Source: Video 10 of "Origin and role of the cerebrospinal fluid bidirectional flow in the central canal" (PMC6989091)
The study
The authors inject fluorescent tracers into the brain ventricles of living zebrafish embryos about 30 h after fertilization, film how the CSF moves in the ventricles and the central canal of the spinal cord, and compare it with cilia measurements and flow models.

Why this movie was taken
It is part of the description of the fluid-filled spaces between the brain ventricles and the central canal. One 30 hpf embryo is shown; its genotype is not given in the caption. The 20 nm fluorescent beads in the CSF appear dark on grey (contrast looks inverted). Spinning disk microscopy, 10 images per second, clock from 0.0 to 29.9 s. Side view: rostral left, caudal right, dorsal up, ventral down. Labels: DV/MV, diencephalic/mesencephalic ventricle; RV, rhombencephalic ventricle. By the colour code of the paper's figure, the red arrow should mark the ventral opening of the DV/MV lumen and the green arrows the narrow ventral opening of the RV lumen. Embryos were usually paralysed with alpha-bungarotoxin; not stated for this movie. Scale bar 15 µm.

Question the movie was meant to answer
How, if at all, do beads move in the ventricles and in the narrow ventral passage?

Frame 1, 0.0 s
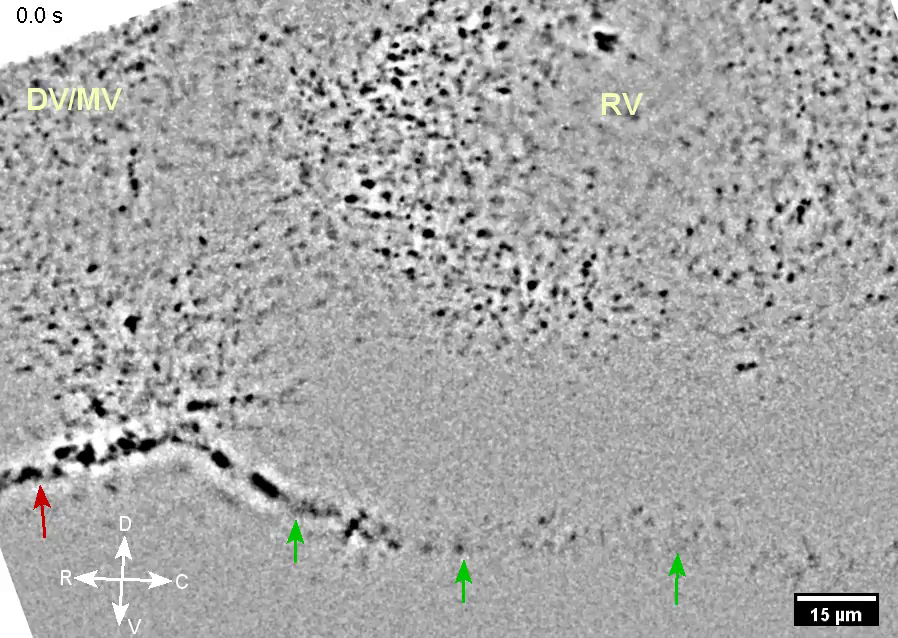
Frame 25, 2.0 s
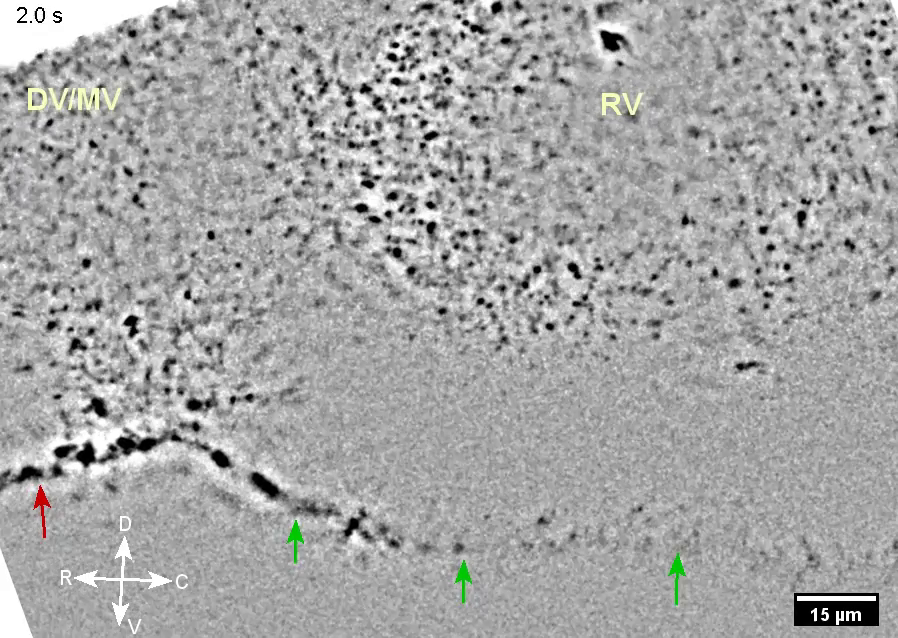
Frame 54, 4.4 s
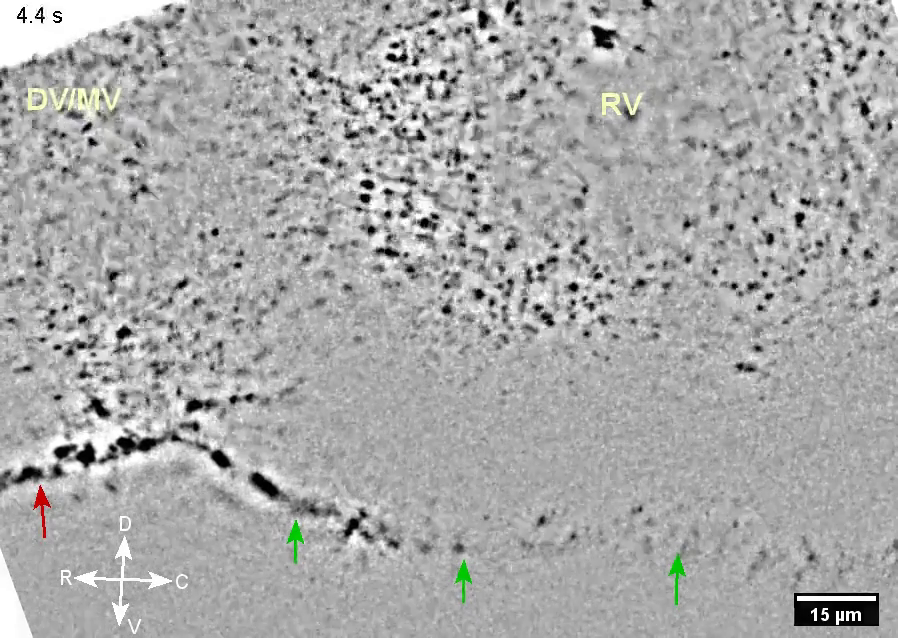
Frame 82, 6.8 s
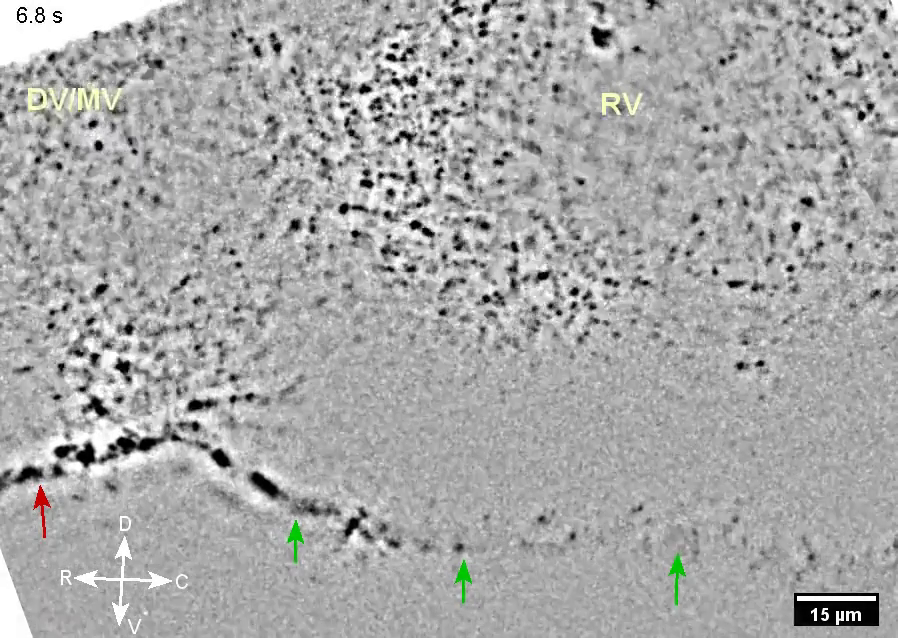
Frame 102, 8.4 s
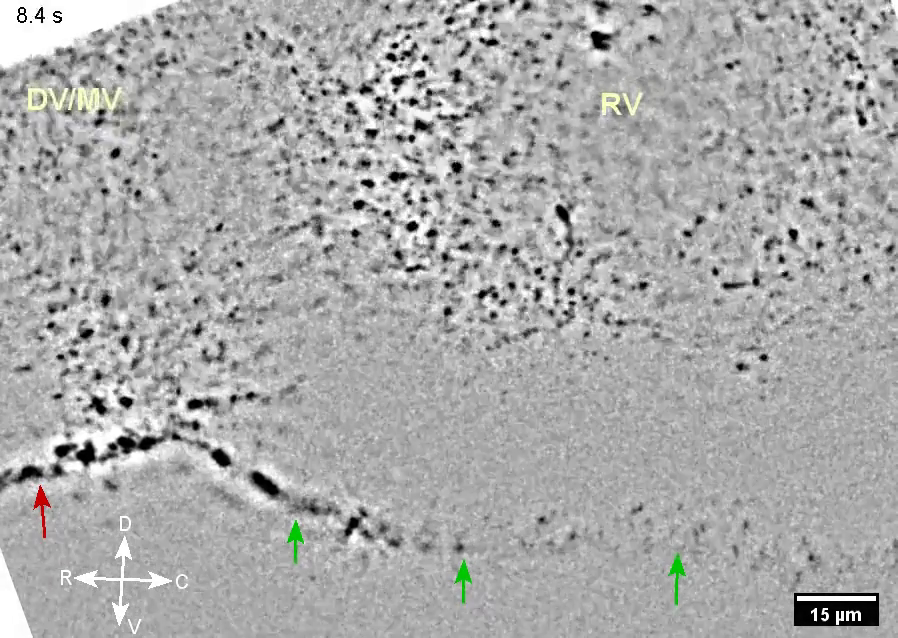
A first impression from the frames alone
CSF flows both ways in the ventral brain passage: caudally on the ventral side, rostrally on the dorsal side. Seen: faint ventral beads run caudally at about 15-25 µm/s without turning back, while dorsal beads near the caudal arrow move rostrally at about 5-8 µm/s (clearest at 0-1.8, 8.1-9.1 and 21.4-22.6 s). Known: the central canal shows ventral-caudal and dorsal-rostral flow [PMC6143598], and one study found ventricular cilia immotile at 27 hpf [PMC4915066]. Inference: the canal's flow pattern already extends rostrally under the hindbrain, probably driven by a motile ciliated floor beneath ventricles that mostly pulse. A heartbeat pushing all the fluid one way cannot give opposite simultaneous flows. Cilia are not imaged.

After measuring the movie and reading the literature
Backward flow under one embryonic zebrafish hindbrain
In one zebrafish embryo, beads in the thin fluid passage under the hindbrain move only tailward at first, but about 65 µm further on some beads move headward above the tailward stream, in a passage the authors describe as one-way; what drives this is untested.

The tests that would decide the cause cannot be run here: cilia imaging, immotile-cilia mutants, a stopped heart, a depth stack and a second embryo. What follows is one embryo in one plane.

At 30 hpf, fluid reaches the zebrafish central canal through a thin passage beneath the hindbrain ventricle. The authors describe flow there as one-way, citing this movie. The first reader saw two-way flow. Each fits a different stretch.

Between the middle and caudal arrows, 11 of 11 streaks run caudally, with no return above them; the sign holds in 12 of 12 time blocks. This fits Fig 7D and goes against the reader for this stretch.

At the caudal arrow the moving-bead zone grows from about 3 to 8 µm. Dorsal streaks there are rostral (12 of 12) above a caudal core (14 of 14). Slightly further on, dorsal-wall streaks are caudal (7 of 7, about four beads), then rostral again (18 of 18). Shuffled frames give 0-1 in these zones. Streaks are not independent beads. A velocity map shows the dorsal flow splitting at one place and opposed flows meeting 5-9 µm further caudal. This suggests recirculation rather than a continuous rostral layer, but no bead was followed round a loop.

Several measurements are weaker. The chamber dorsal zone is rostral in only 9 of 12 blocks, the chamber middle has no net direction, and one tissue control has a small caudal bias. The most caudal return is not a peak in the first 10 s. Tracking supports the dorsal zones (10 rostral to 2 caudal, and 5 to 0) but is mixed in the caudal ventral zone (4 caudal, 3 rostral).

The pulse alone does not explain it: ventricle beads oscillate at 1.54 Hz with little mean motion, while the opposed streams keep their net sign in every quarter of the pulse. Steady pressure through a widening should not return fluid this fast (established physics). A local drive by ventral cilia is the best inference; the authors report few motile cilia here, and their sparse-cilia canal model makes eddies. No cilia are seen in this movie.

The main rival is anatomical. If this is already the central canal, such flow is published (PMC6143598). The small height, the green arrow and a straight-line distance of 65-96 µm, against a stated 233 µm, favour the passage but do not prove it. Beads at different depths also remain possible.

The same method recovers the known canal flow in Video 1, but none of the 3 movies opened shows beads in this passage. A depth stack with labelled cilia, from passage into canal, would settle it.

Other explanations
1. Already the rostral central canal, with its published two-way flow and vortices (about 25%, the second half of the best explanation). FOR: 4.6-4.8 µm/s matches the canal's ±4.8; distance along the passage is not known from this crop. AGAINST: about 8 µm tall rather than about 13-15; at a green arrow; 65-96 µm in a straight line from the rostral green arrow, against a stated length of 233±24 µm; Fig 7C1 shows a local widening to 7 µm inside the passage.

2. Beads at different depths, in side or stacked cavities (about 20%). FOR: dorsal beads appear near x~725 and part in both directions, so entry from out of plane is likely; mixed ventral tracks. AGAINST: the map is continuous. Not tested, because there is one plane.

3. Intermittent or slowly changing flow rather than a standing pattern (about 10%). FOR: thirds of the movie differ. AGAINST: sign holds in 11/12 blocks at x765-820.

4. Heartbeat pulsation or aliasing (under 5%): sign does not follow pulse phase. Heart stop not tested.

5. Weak pressure-driven corner eddy (about 5%): return too fast.

6. Drift, compression or processing (under 5%): neighbouring zones have opposite signs and shuffling gives 0-1 rostral-zone streaks, but one control has a small caudal bias, which cannot make rostral streaks.

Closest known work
Nearest: PMC6989091 (source, opened): same movie, one-way flow in the passage, few motile cilia, eddies in the canal. Left as new: in this one embryo, headward beads above the tailward stream at and past the caudal green arrow, if that place is still the passage.
PMC6143598 (opened): ventral-caudal, dorsal-rostral flow with local vortices in the canal, 2.8 and 2.45 µm/s. Same flow kind; if the region is the start of the canal, nothing is new.
PMC6089837 (opened): two-way canal flow in siblings and scospondin mutants; no hindbrain passage in the passages read.
PMC4915066 (opened): brain cilia immotile at 27 hpf; spinal canal branches from the ventral diencephalic ventricle; no bead map of the passage in the passages read.
PMC10617989 (opened): fiber and canal cilia; no passage flow in the passages read.
PMC9495466, PMC12344991: abstracts only, ventricle models.

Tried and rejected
- Lag-1 band correlation was dominated by slow or static structure.
- Drift from one tissue window gave an apparent vertical shift of 0 to 4.35 px over the movie. I judged it unreliable because the window holds mobile deposits, but did not prove this; it is about 0.03 µm/s, far too slow and in the wrong axis to matter.
- Nearest-neighbour tracking: sparse, supports the dorsal zones, mixed in the caudal ventral zone, with one implausible -18 µm/s track.
- Colour streak images unreadable.
- First pulse script failed, redone.
- A dorsal return between the middle and caudal arrows: looked for, not found.

